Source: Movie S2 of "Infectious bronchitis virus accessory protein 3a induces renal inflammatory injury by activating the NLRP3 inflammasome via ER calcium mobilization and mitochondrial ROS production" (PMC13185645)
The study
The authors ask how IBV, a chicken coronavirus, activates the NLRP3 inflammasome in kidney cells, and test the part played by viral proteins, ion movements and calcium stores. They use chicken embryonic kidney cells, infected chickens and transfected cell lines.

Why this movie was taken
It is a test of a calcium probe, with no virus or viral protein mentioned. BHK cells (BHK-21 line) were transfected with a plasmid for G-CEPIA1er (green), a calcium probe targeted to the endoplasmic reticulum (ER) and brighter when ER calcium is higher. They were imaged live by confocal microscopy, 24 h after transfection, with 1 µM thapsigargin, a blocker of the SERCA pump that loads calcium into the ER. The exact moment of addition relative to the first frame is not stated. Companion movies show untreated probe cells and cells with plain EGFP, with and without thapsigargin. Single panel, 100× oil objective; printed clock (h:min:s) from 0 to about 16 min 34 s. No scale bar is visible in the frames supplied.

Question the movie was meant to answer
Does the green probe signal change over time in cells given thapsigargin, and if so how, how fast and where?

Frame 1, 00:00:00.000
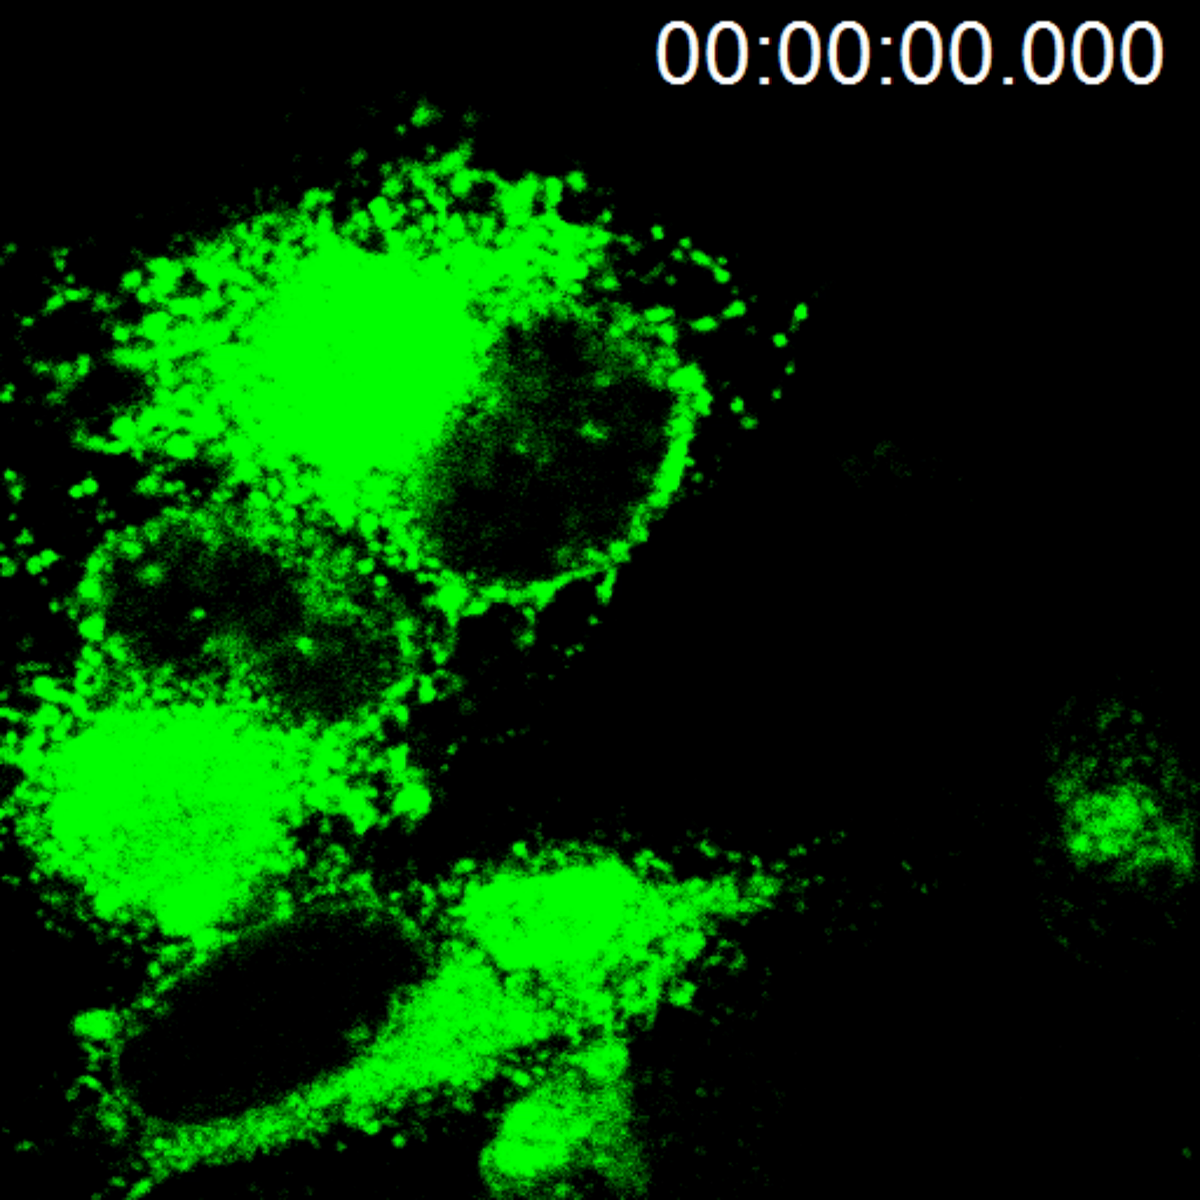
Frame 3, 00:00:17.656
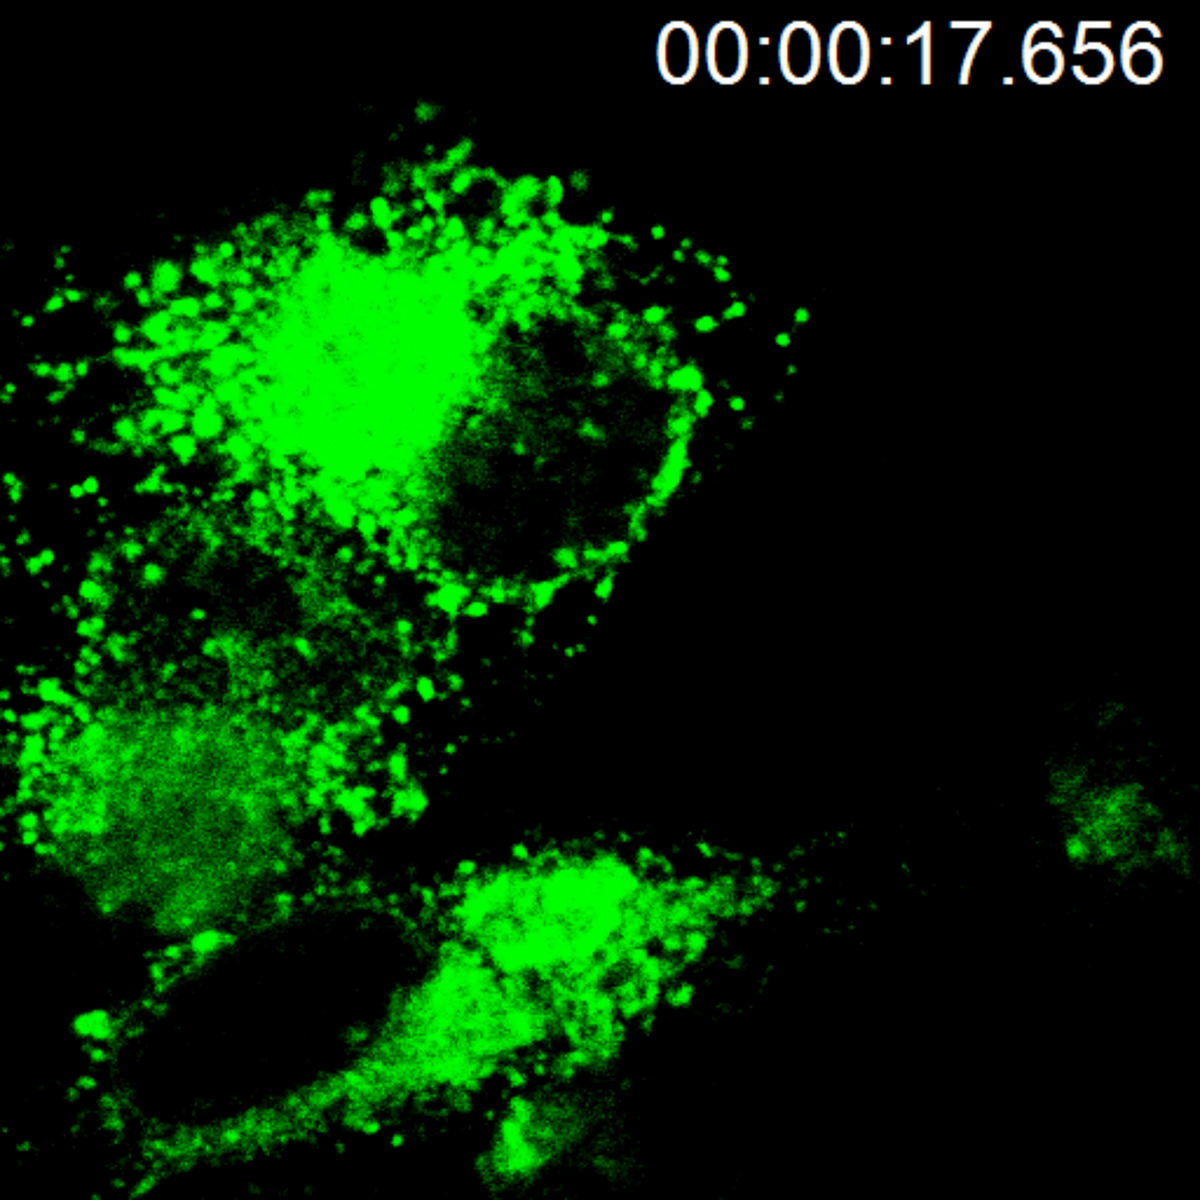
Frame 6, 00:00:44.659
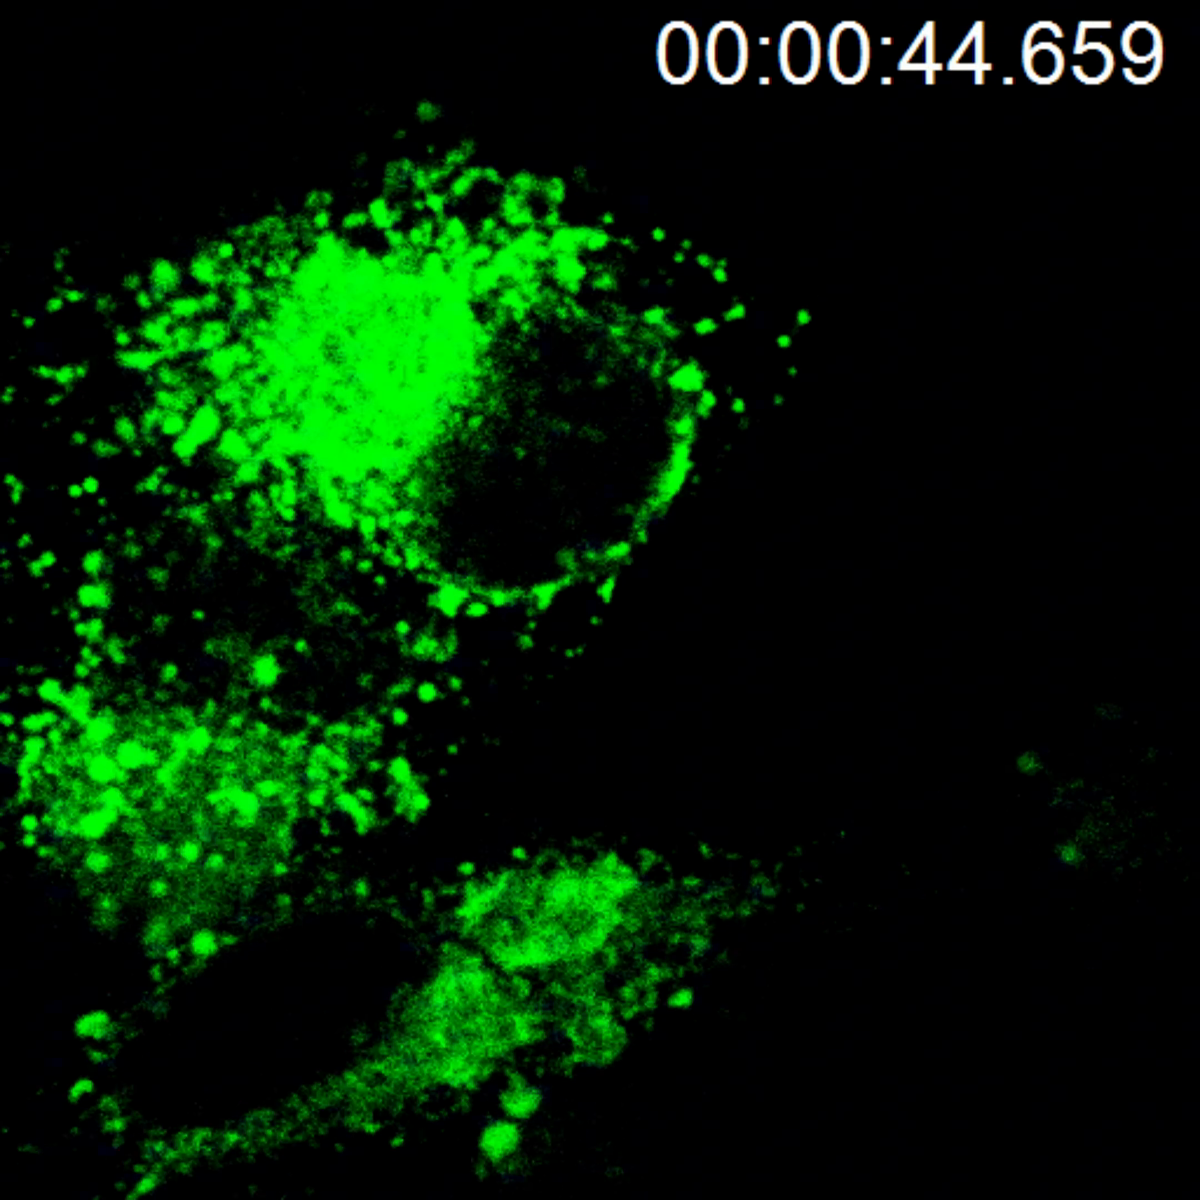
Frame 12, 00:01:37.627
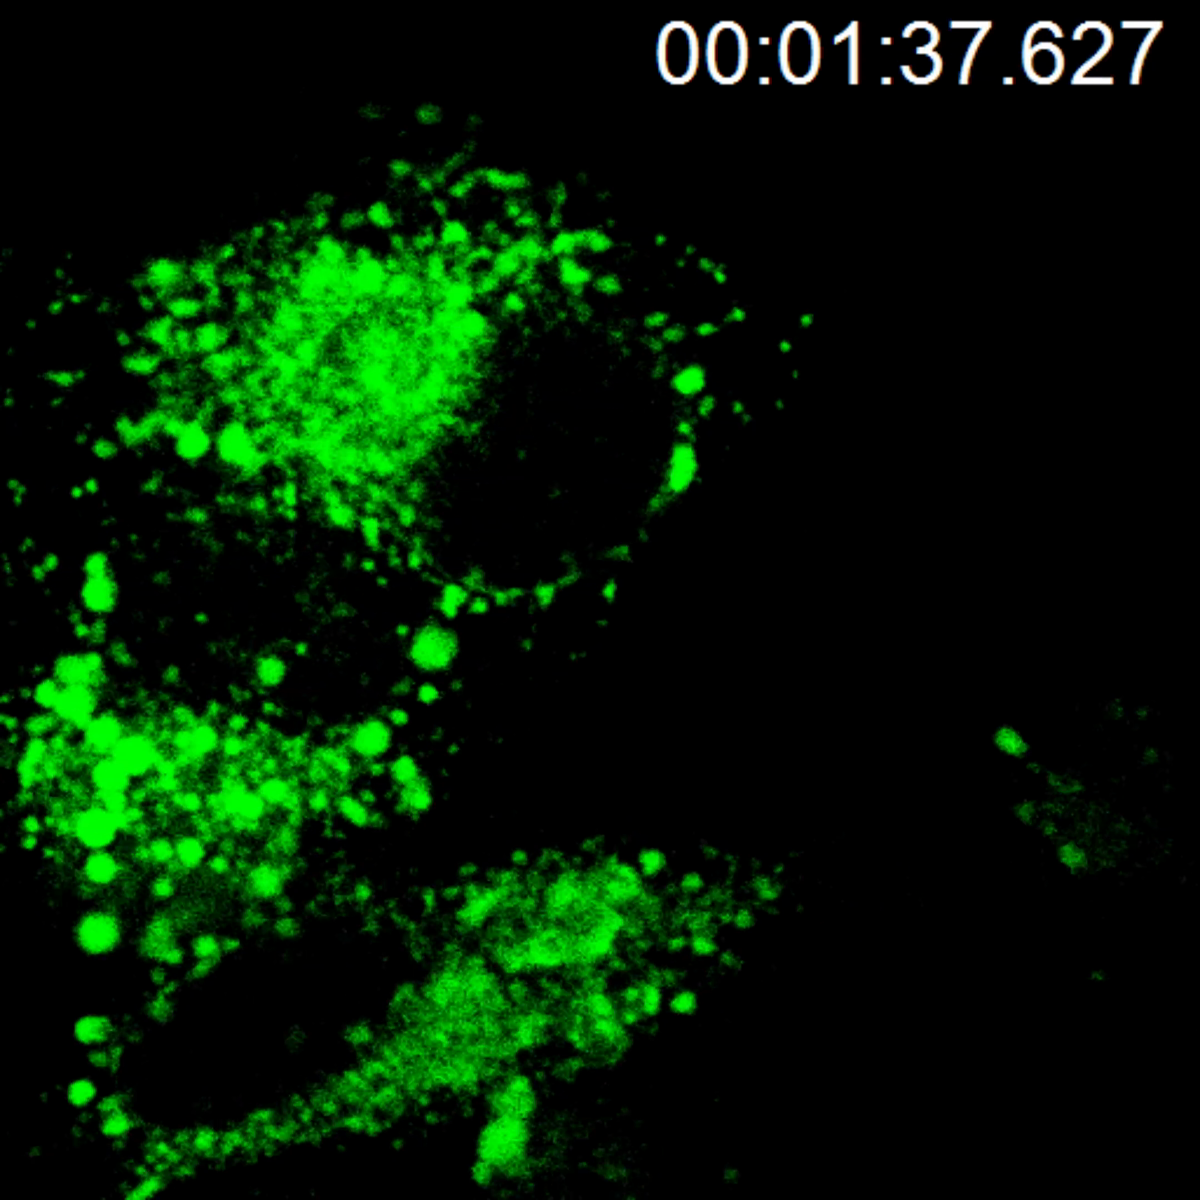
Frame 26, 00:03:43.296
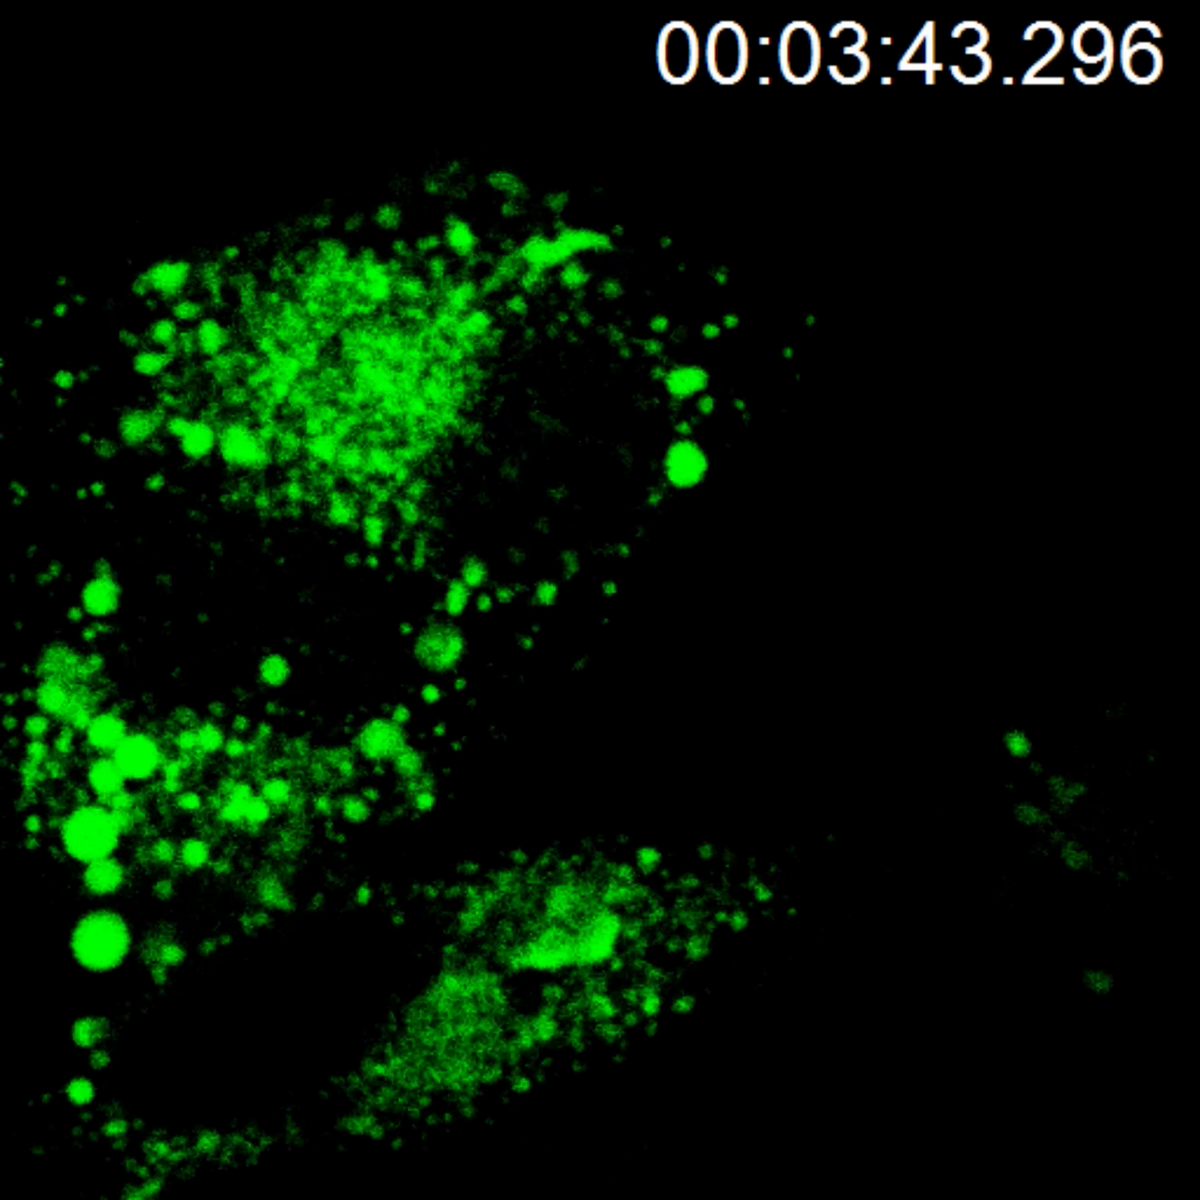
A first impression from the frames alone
The nuclear envelope lumen pearls: a continuous bright rim becomes separate beads, and one segment rounds into a sphere. Seen: the top cell's rim starts as a nearly continuous arc, thins into beads over about 1.5 min, and a thick segment becomes oval and then spherical by frame 26, while the rim between beads goes almost dark. The lowest cell's nucleus also ends up edged by isolated round bodies. Known: the perinuclear space is continuous with the ER. Inference: the two nuclear membranes may be separating focally and gathering lumen into blebs, as in a pearling or osmotic instability, which is more than a drained store would predict. The notes report that untreated probe cells keep continuous rims. Apparent beading could instead arise if probe stays visible only where the rim was already thick.

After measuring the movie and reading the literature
One stretch of perinuclear ER becomes a sphere
In one thapsigargin-treated cell, one stretch of the bright band around the nucleus pulled in, rounded up, swelled and later went dark, as part of a wider break-up of the ER in this single field whose cause (drug, handling or light) is untested.

What cannot be tested comes first. There is one treated field, one optical plane, one calcium-sensitive probe, no membrane marker and no vehicle addition. So whether the band is nuclear envelope, whether the bodies are sealed, and whether thapsigargin is the cause are open.

What is seen is narrower than the first report. The ER is normally one connected lumen that includes the space inside the nuclear envelope. If calcium were only draining, the outline would fade without changing shape. In the top cell, one segment of the bright band shortens from 105 to 54 px between frames 6 and 10. It then rounds, from eccentricity 0.91 to 0.48 by frame 26 and 0.23 by frame 40, and grows from 909 to 2273 px by frame 54, into pixels that had been dark. Fading or drift does not do this. But the connected segment was larger still at frame 1 (2745 px), so collecting existing lumen is not separated from swelling.

The count is small. One of two assessed rims shows it. In the lowest cell the thin rim line fades, and the round bodies lie outside it. On the top rim, the other large body grows a little but becomes more oval. The small beads are weak evidence: clipping a constant from frame 6 gives similar gaps, and untreated rims reach the same number of segments, one of them also the same gap fraction, late.

The best reading is ER vesiculation in this field, with the rim taking part. Both cleanly tracked bodies off the rim also grow and round. The treated band is 22 px wide at frame 1 against 10 px untreated (saturation inflates it), so it probably includes ER lying on the nucleus. The sphere grows outward and goes dark between frames 60 and 69, faster than nearby puncta and main ER. That fits a separate compartment emptying, though leaving the focal plane is not excluded.

Untreated probe cells formed no spheres in 0 of 2 measured rims, but they received no solution. EGFP cells given thapsigargin were indecisive: void number fell while void area rose, then fell.

The source paper uses the movie to validate the probe and reports a fall in fluorescence. Fig. 4H shows the round bodies without comment.

The nearest opened paper shows thapsigargin enlarging the perinuclear space at 10 min by EM. Live ER fission is known in neurons, where 0.2 uM thapsigargin did not cause it. A 1997 Cell paper, unread, may describe nearly this. What is left as new is the time course of one segment in one cell.

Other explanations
1. Dimming only, leaving thick spots visible. For: field mean 56 -> 20 by frame 26; offset clipping and the untreated small rim both give gaps. Against: the segment changes shape and enters dark pixels. About 0.05 for the sphere, about 0.45 for much of the small beading.
2. Pearling specific to the space between inner and outer nuclear membranes. For: the sphere sits on the rim and the gaps go dark. Against: frame 1 rim width 22 px versus 10 px untreated (saturation widens it), so ER cisternae are probably included; outward growth; lowest rim fades instead; spheres off the rim. Only 1 of 2 rims. About 0.1.
3. Light damage, dying cells or shock from adding the solution. For: most of the field changes within 1-2 min; hypotonic medium makes similar ER spheres (abstract only). Against: untreated probe cells at a similar frame interval stay intact, but they received no vehicle and laser power is not stated. EGFP + thapsigargin cells: dark-void count falls 20 -> 8 from frame 6 to 26, but void area fraction rises 0.029 -> 0.050 and then falls to 0.010; these are different cells that contract and bleb, so it decides nothing. About 0.3 as cause.
4. Focus change or a body moving into the plane. Against for rounding: continuous tracking, little drift; under 0.05. Not excluded for the disappearance at frames 60-69.

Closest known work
NEAREST OPENED: PMC12238333. 2 uM thapsigargin enlarges the perinuclear space at 10 min, with vacuolization, in RBL-1 cells by EM; ballooning also in J774 and HMC1.2 cells at 60 min. Same drug and place. Differs: fixed EM, other cells, ballooning rather than beads. Left as new: only the minute-by-minute course of one segment in one BHK cell.
PMC2668765 (opened): live lumenal-marker imaging of rapid ER fission into vesicles after NMDA or ionomycin; cites earlier fission by high calcium in non-neuronal cells. Differs: neurons, and 0.2 uM thapsigargin caused none.
PMC10264389 (opened): the SERCA blocker CPA for 12 h swells the outer nuclear membrane (space up to 120 nm); slower and smaller.
Subramanian & Meyer 1997, Cell, 'Calcium-induced restructuring of nuclear envelope and endoplasmic reticulum calcium stores': not opened, seen only as a citation; search did not return it. From memory, as a lead: calcium fragmented ER tubules and lumenal GFP gathered in an envelope-associated vesicle. If so, little is new.
PMC11069511, PMC6733880 (not opened; abstracts): hypotonic swelling makes large ER vesicles or swollen ER.
PMC8472773, PMC4316587 (opened): passages found did not address it.

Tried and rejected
The 'body' block of a check used wrong coordinates and the 'cytoplasmic sphere' block of a check followed a wrong object; both discarded and redone. Tracks S2 and S3 merged with neighbours and were not used. Track rim2 was used only to frame 40; it later shrinks and jumps in shape. The gap fraction, segment count and CV were each rejected as proof of beading, because offset clipping or the untreated rims give similar values. Dark-void search in EGFP cells was indecisive. Frame 6 has odd compression colour in gained views; the shape change does not depend on it alone.

